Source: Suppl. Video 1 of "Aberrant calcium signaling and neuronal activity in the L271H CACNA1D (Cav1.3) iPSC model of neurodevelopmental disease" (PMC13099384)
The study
The authors make induced pluripotent stem cells (iPSCs) from a patient with a heterozygous L271H variant in CACNA1D, the gene for the pore-forming subunit of the voltage-gated calcium channel Cav1.3. They turn these and healthy-donor iPSCs into neural progenitor cells, midbrain neurons and cortical organoids, and compare them.

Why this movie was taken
It is an example of the calcium recordings from live neural progenitor cells in culture. Left panel, labelled CTRL: cells from a healthy donor. Right panel, labelled L271H: cells from the patient. Green is Calbryte 520 AM, a dye loaded into the cells that gets brighter when calcium inside the cell rises. No stimulus is described; the recordings are of spontaneous activity, at room temperature with a 40x water immersion lens. The methods give 2.6 frames per second and the progenitor recordings lasted 20 min, but the movie has no clock or scale bar, and its playback speed and how much of a recording it covers are not stated.

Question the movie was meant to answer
Do the progenitor cells show spontaneous changes in calcium, and how do control and L271H cells compare?

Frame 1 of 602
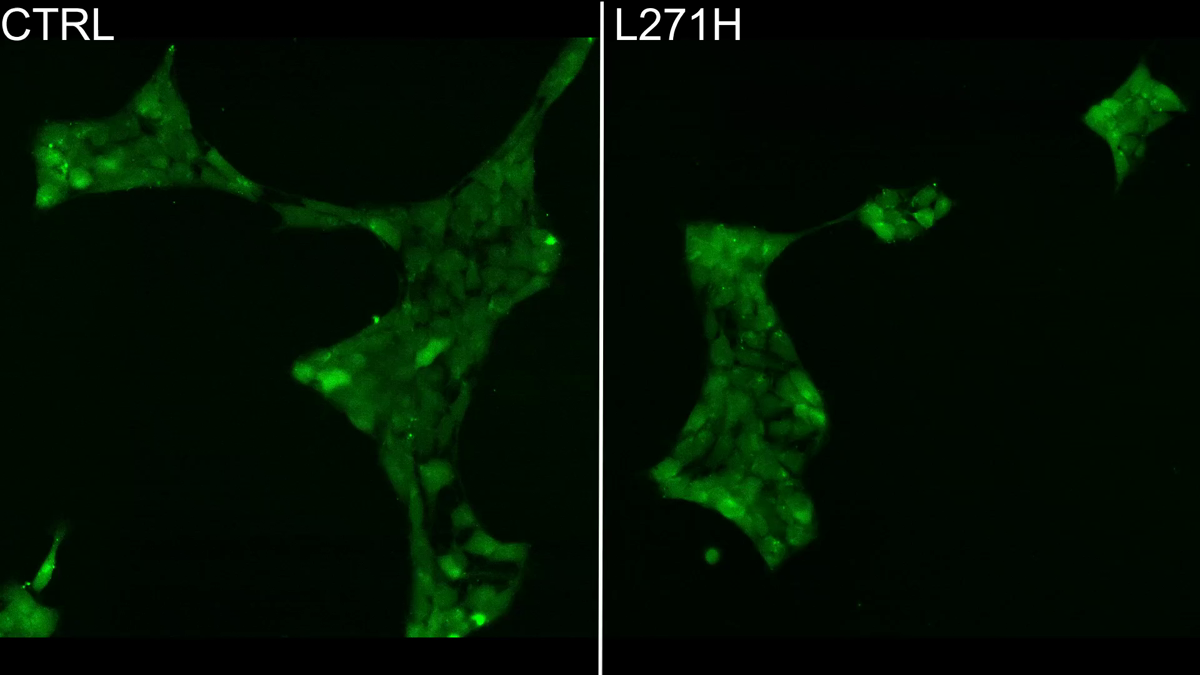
Both panels show neural progenitors growing as adherent islands, with cells packed against one another and stretched into thin bridges between some groups. Progenitors, like other cells, keep resting cytosolic calcium very low by pumping it out of the cell and into the endoplasmic reticulum (ER). Calcium can then rise briefly when plasma-membrane channels open or the ER releases its store through IP3 receptors. In progenitors generally, such spontaneous rises have been linked to proliferation and differentiation. Cav1.3 is one possible entry route, since it opens at more negative voltages than most L-type channels; a variant that changes its gating could alter how often, or how strongly, calcium rises. The recording asks whether that happens without a stimulus.

At this moment most cells of both genotypes carry modest, fairly even Calbryte signal, consistent with loaded cells near rest. A few control cells stand out, including an elongated one inside the main island and some at its margins; patient cells vary more mildly. These bright cells may be caught mid-rise, but they could equally be thicker, rounded or more heavily loaded, and one frame cannot decide. Because Calbryte is a single-wavelength dye, brightness differences between the panels do not establish different resting calcium; changes within each cell over time will be the useful evidence.

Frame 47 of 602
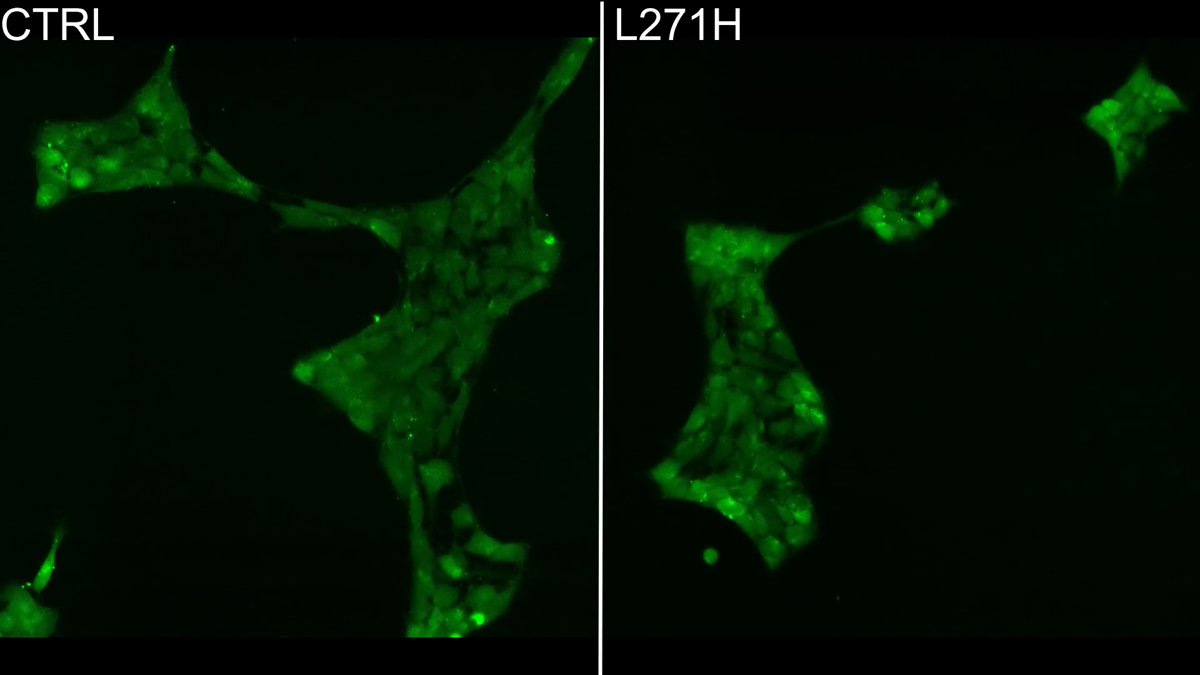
Two control progenitors are ending spontaneous calcium rises while two other cells, one of each genotype, fire new ones. The elongated cell inside the main control island and the cell just behind its tip were mid-transient at the start, not just thicker or more heavily loaded. The elongated cell stays high at first, then falls to half within about 10 frames; the cell behind the tip steps down more slowly and nears baseline only at the end. Calbryte falls as calcium is cleared, probably by SERCA pumps refilling the ER and by plasma-membrane pumps and exchangers, so entry or release may have lasted longer in the second cell.

A cell on the lower edge of the smaller control island nearly doubles its signal by about frame 29, and an L271H cell in the packed top of the main patient island doubles by about frame 27. Both rise faster than they decay, as a short burst of entry or release followed by slower pumping would produce. No neighbour follows any of these cells within this stretch. The control tip cell stays bright, which favours thickness or loading, though sustained calcium is possible. One transient per genotype cannot implicate Cav1.3.

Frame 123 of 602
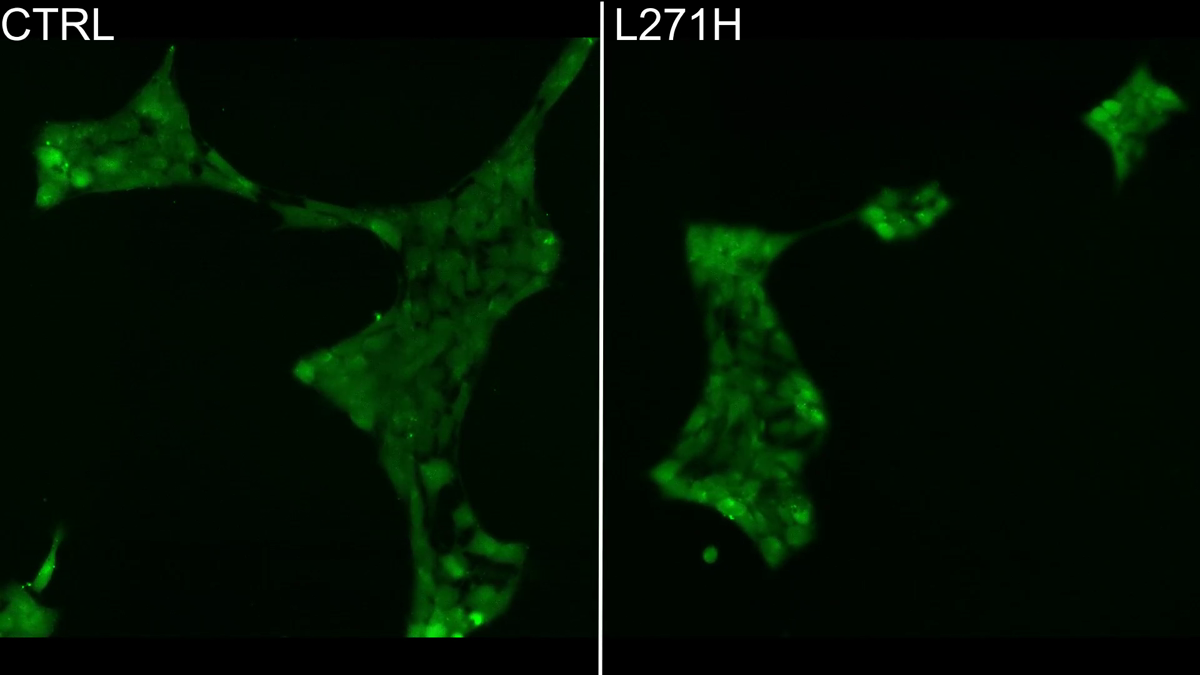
Progenitors of both genotypes keep raising their calcium one at a time. In the main control island, the cell directly beside the one that has just recovered behind the tip starts to rise around frame 47, peaks near 61 at about 1.7 times rest and recovers by about 93. Neural progenitors in other systems form functional gap junctions (PMC11203596) and respond to ATP (PMC3598966), so a signal could have passed between these two, but one pair may be coincidence. A cell in the upper main island shows a weaker, longer rise from about frame 61.

In the patient panel, a cell in the island's lower half, toward its outer flank, begins rising near frame 75, doubles by 95 and is half-recovered by 107. Its neighbours stay level, so it is a real single-cell transient even though patient outlines soften with focus drift, which could still hide smaller rises.

Late on, a cell at the lowest edge of the main control island climbs from about frame 95 and is still high, and one at the outer margin of the smaller island jumps by about a third near 119. The tip cell holds its signal, which strengthens the case for thickness or loading. The two cells active at the start do not refire.

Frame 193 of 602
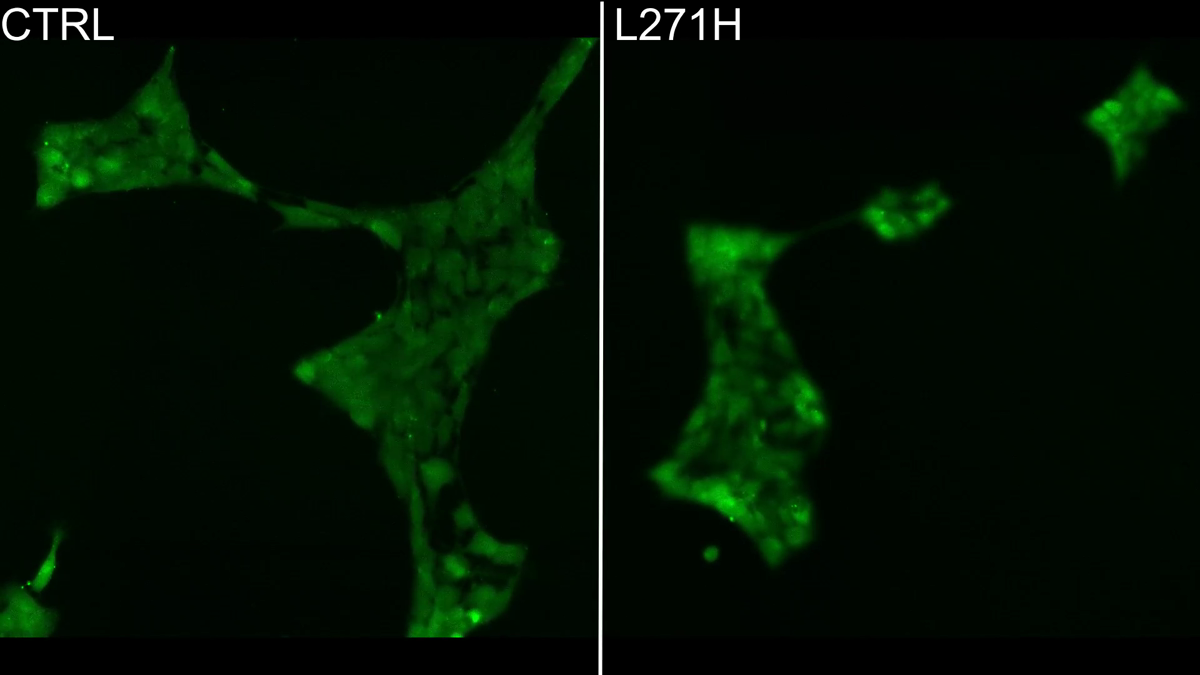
Two control progenitors complete calcium transients while L271H cells start slower rises. The cell at the outer margin of the smaller island falls quickly from its recent jump, and the cell at the lowest edge of the main island peaks around frame 143 at nearly twice its resting signal, then is half-recovered by about 155 and near rest by 190. Their neighbours hold steady, so these are single-cell events, with calcium probably pumped back into the ER or out of the cell. The cells active at the start do not fire again, so control activity still looks sparse and unsynchronised.

In the patient island, a small patch no more than a cell or two wide in the packed top brightens by about half from frame 157 and stays high. The cells around it change far less, which favours a calcium rise over focus drift, although outlines are blurred here. A cell on the lower edge also gains roughly a fifth and then eases, too little to call with the same blur. A small bright spot in the island's lower half stands out from about frame 187; it is smaller than a cell, so it may be debris or a process. None of this points to altered Cav1.3 activity.

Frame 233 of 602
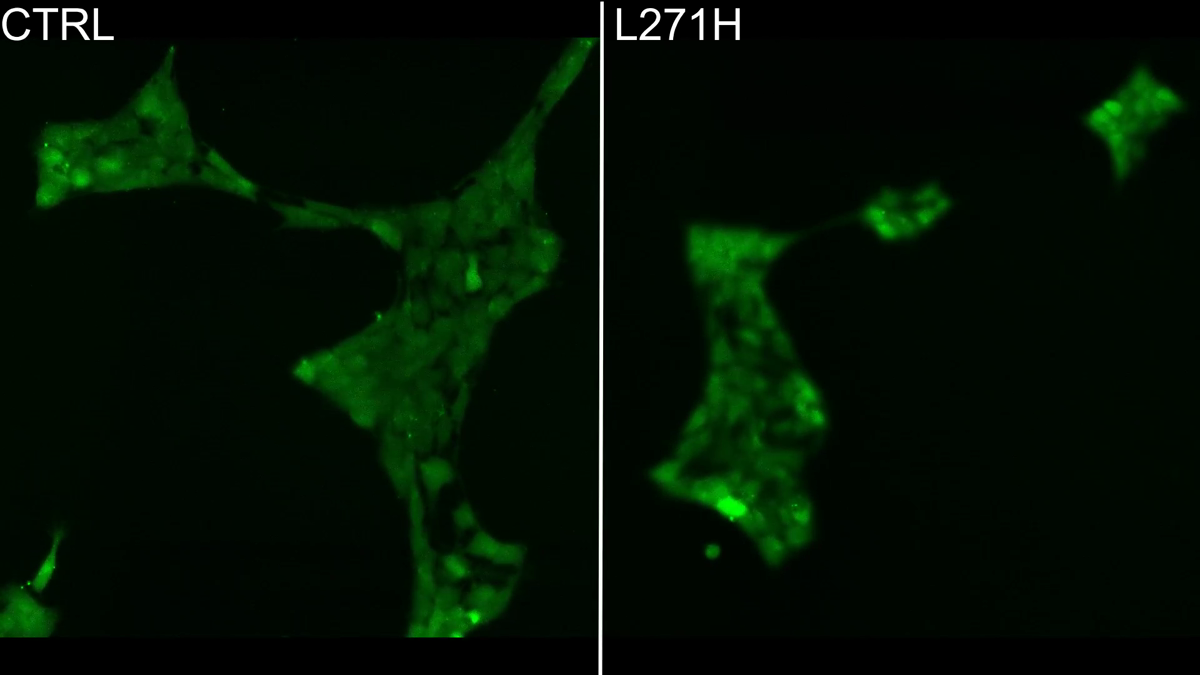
One progenitor of each genotype raises its calcium strongly. On the lower edge of the main patient island, a cell that had crept up earlier brightens steeply between about frames 207 and 215 and is still high at the end. Its neighbours change far less, so focus drift cannot explain it. Shortly afterwards, a control cell with a rounded body and short process in the upper main island starts from its neighbours' level near frame 215, reaches about two and a half times rest and is still climbing.

Both signals fill the cell without spreading, so calcium is probably entering or leaving the ER faster than pumps clear it. Cav1.3 influx, other channels or IP3-receptor release could each contribute. The patient cell looks brighter, but it began brighter: its rise is only about 1.7-fold and it approaches the top of the display range, so the relative sizes of these two calcium rises cannot be ranked.

Elsewhere in the patient island, the bright patch at the top returns most of the way to rest, completing a reversible local rise, and a cell in the narrow middle begins a modest one near frame 221. The small patient spot fades without developing.

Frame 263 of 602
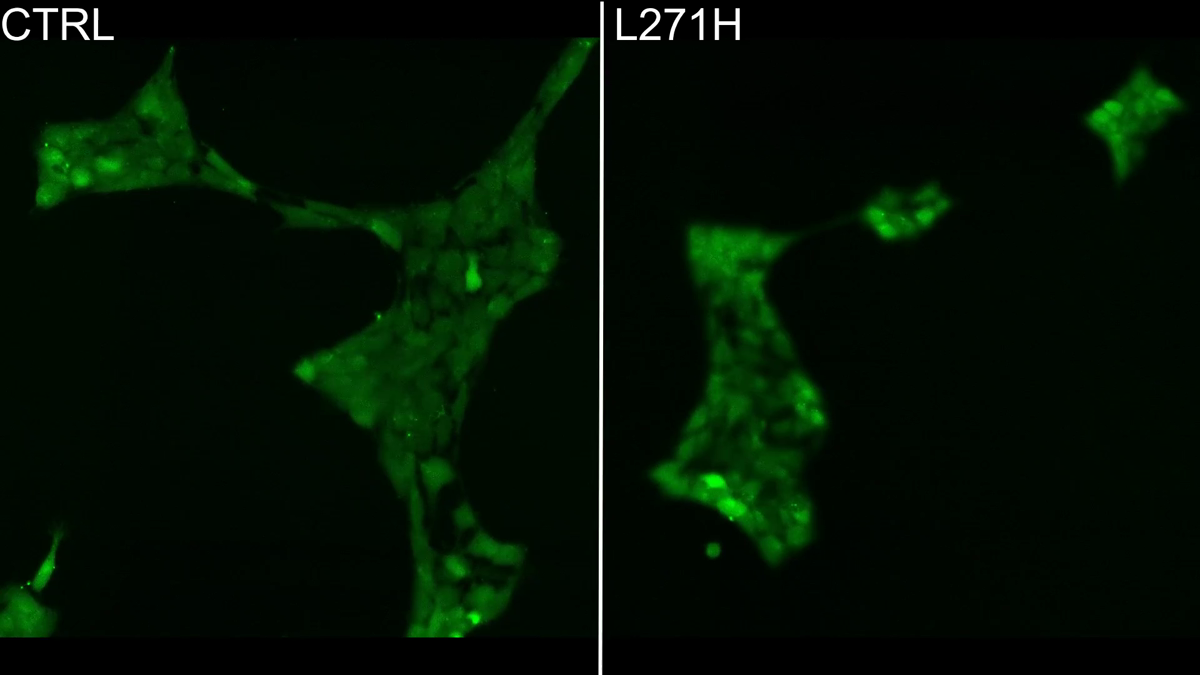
A neighbouring L271H progenitor raises its calcium as the lower-edge cell recovers, so activity appears in two adjacent patient cells in sequence. The first cell stays high until about frame 239, drops markedly by about 251, then holds at an intermediate level, suggesting clearance outpaced supply before residual entry or release balanced it. The cell next to it, toward the island's pointed corner, starts to rise near frame 235, before the first has fallen, and reaches about three times its resting signal by 263. Progenitors in other systems can pass such signals through gap junctions, by IP3 or calcium, or through released ATP. The same kind of pairing appeared behind the control tip, so it is not specific to the variant, and coincidence remains possible in both.

The control cell in the upper island climbs to about three times rest near frame 261, a more prolonged rise than a sharp spike. Two other control cells in the main island, one on its concave edge and one near the first elongated cell, rise more weakly and briefly around frames 239 to 249 without touching it. Neither pattern identifies Cav1.3 as the calcium source.

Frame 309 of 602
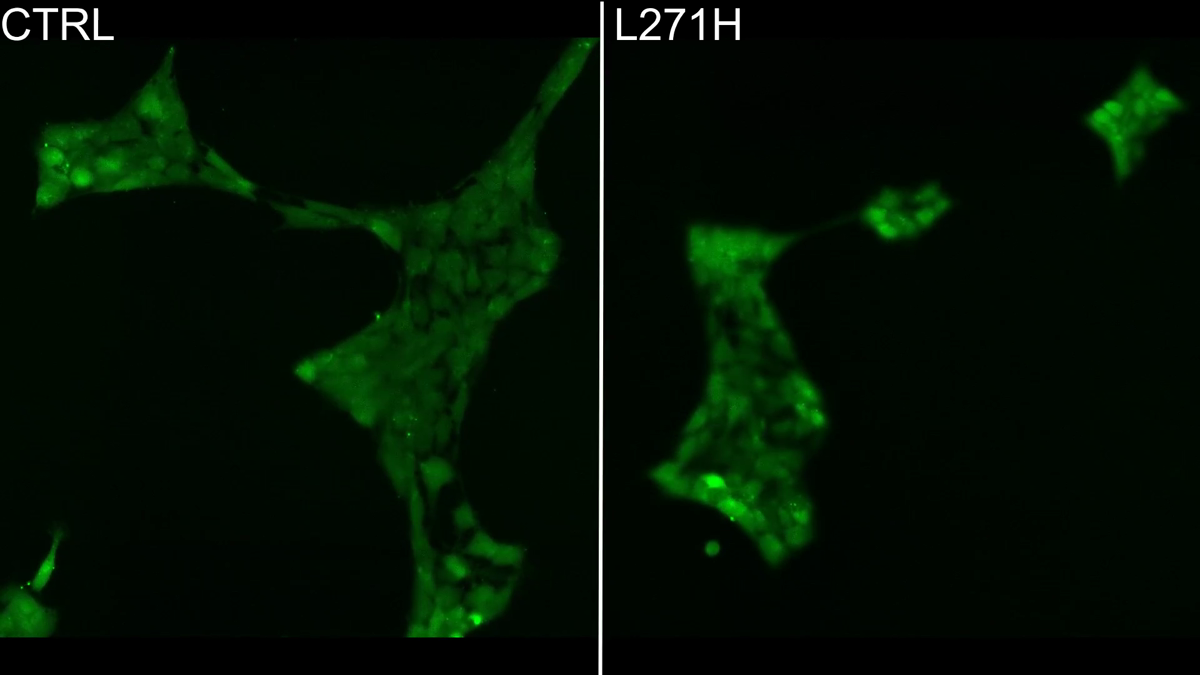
The control progenitor in the upper main island clears its calcium, while the second L271H cell on the lower edge keeps its calcium high. The control cell is half-recovered by about frame 273 and near its neighbours' level by about 291, completing a prolonged single-cell transient. The patient cell stays at more than three times rest, close to the top of the display range, and eases only slightly at the end, so entry or ER release is probably still offsetting the pumps. Its partner, which fired first, holds an intermediate level until about frame 295 and then declines.

No cell touching this pair clearly joins, so any signal passing between them did not become a wave. Farther off in the patient island's lower half, another cell rises in small steps from about frame 257, and the site in the island's top that fired earlier starts to brighten again near 299. Control cells are not silent either: one in the middle of the main island gives a weak, short rise around frame 285, and the apex cell of the smaller island brightens slowly. The long patient plateau would fit Cav1.3 channels that close poorly, but store-operated entry, slow clearance or a stressed cell could produce it too.

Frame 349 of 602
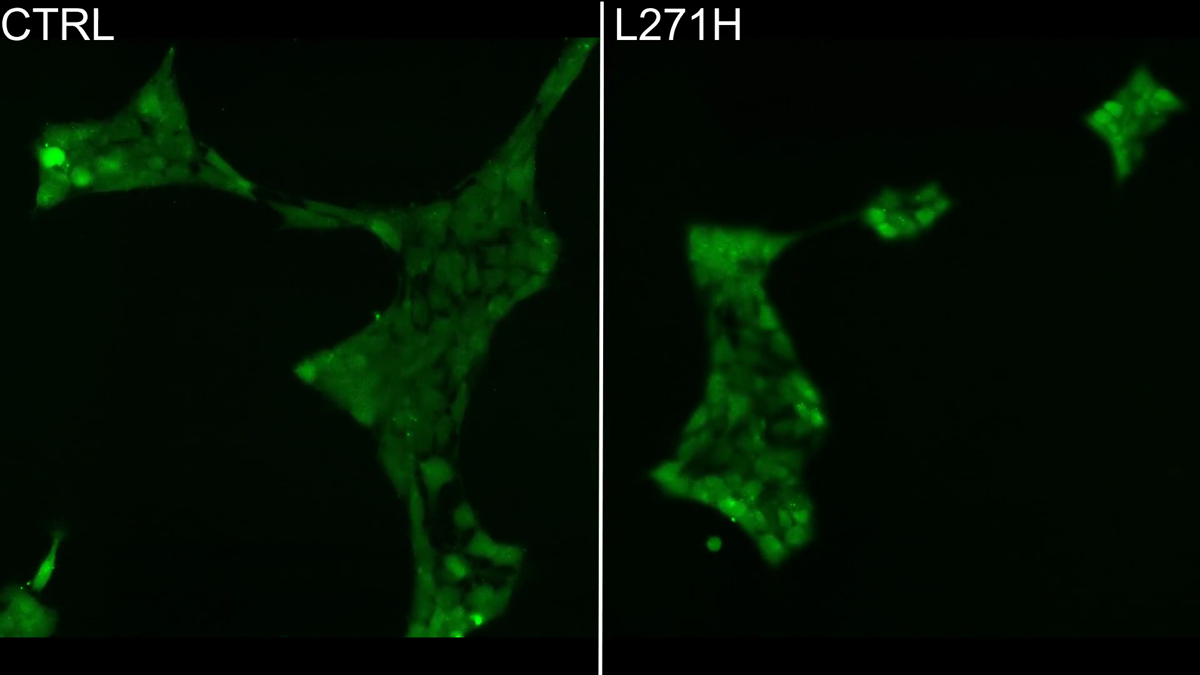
The second L271H progenitor clears its calcium while a control cell in the smaller island begins a strong rise. The patient cell holds its plateau until about frame 320, then falls to near its neighbours' level by 349; its partner also fades. Pumping has overtaken entry or ER release, and the long plateau was reversible. That weakens the stressed-cell explanation, though slow-closing Cav1.3 and store-operated entry both remain possible.

The control cell, rounded and at the outer margin of the smaller island, rises in a small first step around frame 320 and then steeply, reaching the top of the display range by 349. It is the same cell that jumped briefly near frame 119, so one progenitor can produce a short transient and then a much larger rise. Its neighbours hold steady. In the same island, the apex cell peaks near frame 327 and then falls back part of the way, so its earlier brightening included a calcium rise.

Two weaker patient rises also peak here: the cell in the island's lower half, near frame 331, and the repeat at the top, near 325. Both are largely reversed by about frame 350. Strong, prolonged rises are thus not confined to L271H cells.

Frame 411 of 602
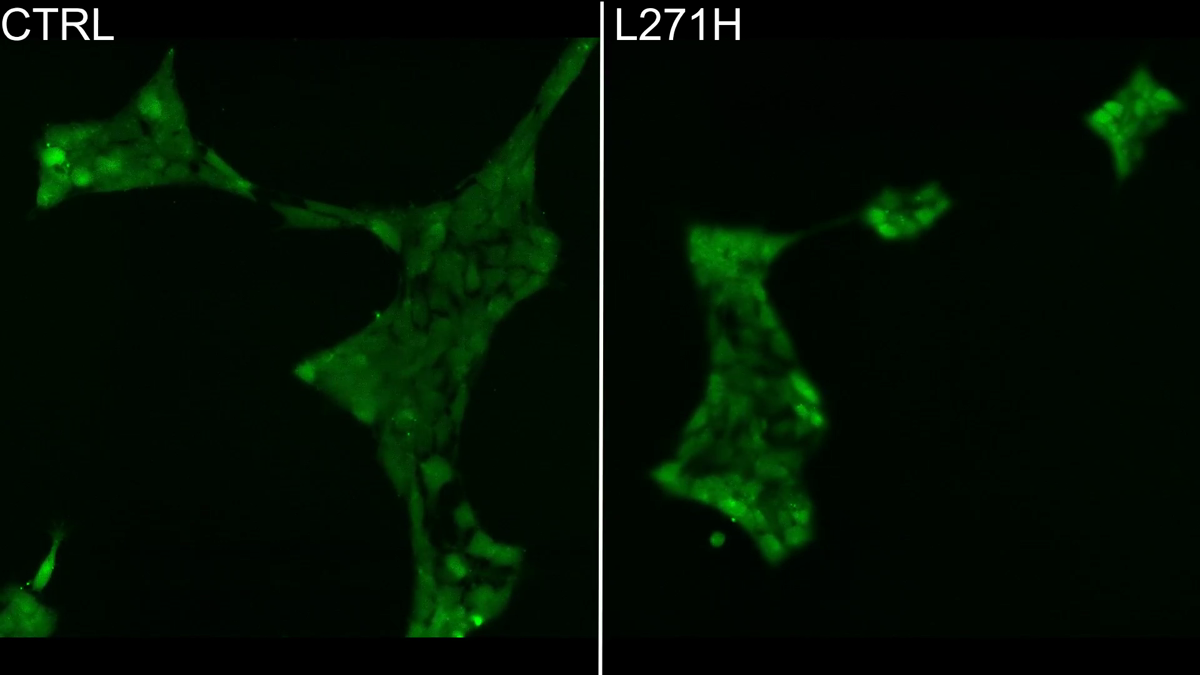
A run of brief L271H transients occurs while the control cell in the smaller island recovers. That control cell stays at the top of the display range until about frame 377, then falls to half by about 411, so pumping has overtaken a prolonged supply. Elsewhere, a control cell in the upper main island rises by about two thirds and recovers within frames 379 to 401, and two more in that region begin rising near the end, including the rounded cell with a short process, which fired before.

Five patient cells are active. One in the island's narrow middle nearly doubles around frame 363 and is half-recovered by 371. The top-corner cell, where the bridge begins, peaks near 383. On the outer flank, one cell peaks near 393, and an elongated cell close to it starts rising as that one peaks and stays high. In the far cluster, one cell peaks near 395 and is largely recovered by 411.

The flank cells could be linked, but a quiet cell lies between them; the others are far apart and probably fired independently. L271H cells can therefore produce brief transients as well as plateaus, which argues against every rise being prolonged by slow-closing Cav1.3.

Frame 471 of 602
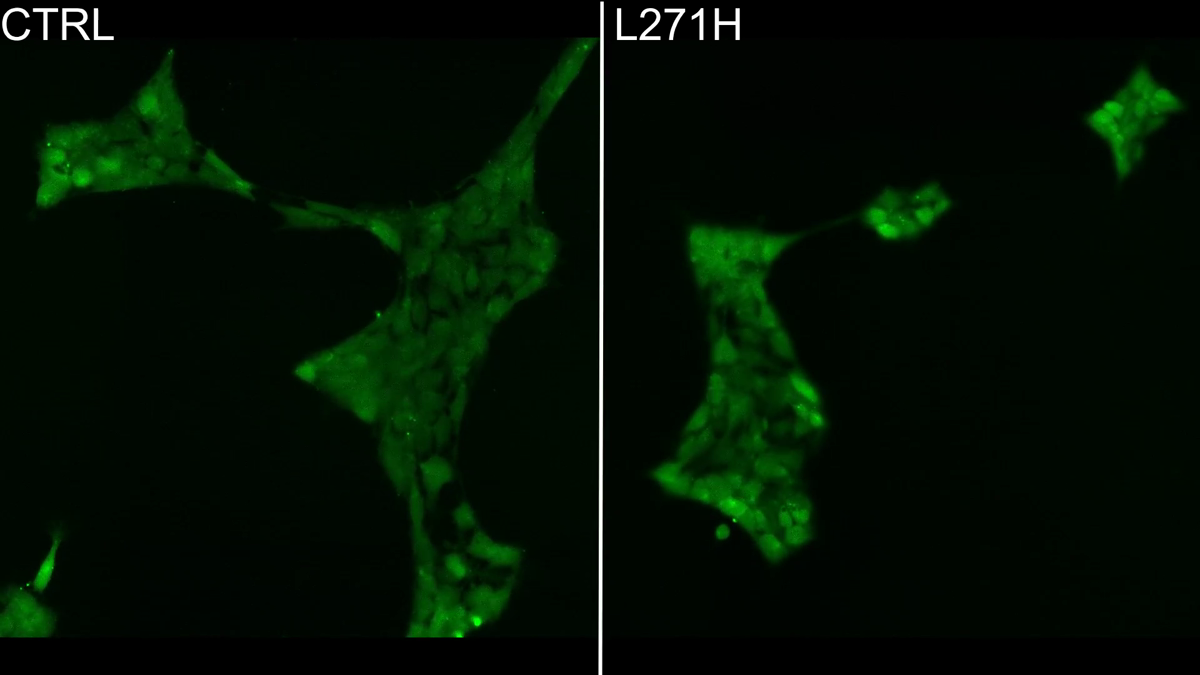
Several progenitors of both genotypes fire while earlier rises end. The control cell at the outer margin of the smaller island fades to a steady low level by about frame 460, so its long rise was fully reversible. In the upper main control island, one cell doubles by about frame 425 and is mostly recovered by 450, and the rounded cell with a short process holds a low second plateau until about 465, weaker than its first. The apex cell of the smaller island gives a second, sharper rise near 453. Repeat firing by the same control cells is now clear.

The L271H flank cell rises further to about frame 439, holds, then falls steeply and has lost most of its rise by 471, so its plateau also ends. At the far lower corner of the patient island, one cell peaks near 429 and is back near its starting level by about 455; the cell next to it rises from about 431 and stays high, another adjacent pair in sequence. Outlines sharpen over the same period, and the gradual brightening in the island's narrow middle may be refocusing, but the corner cell's rise and fall is not. No wave appears in either genotype.

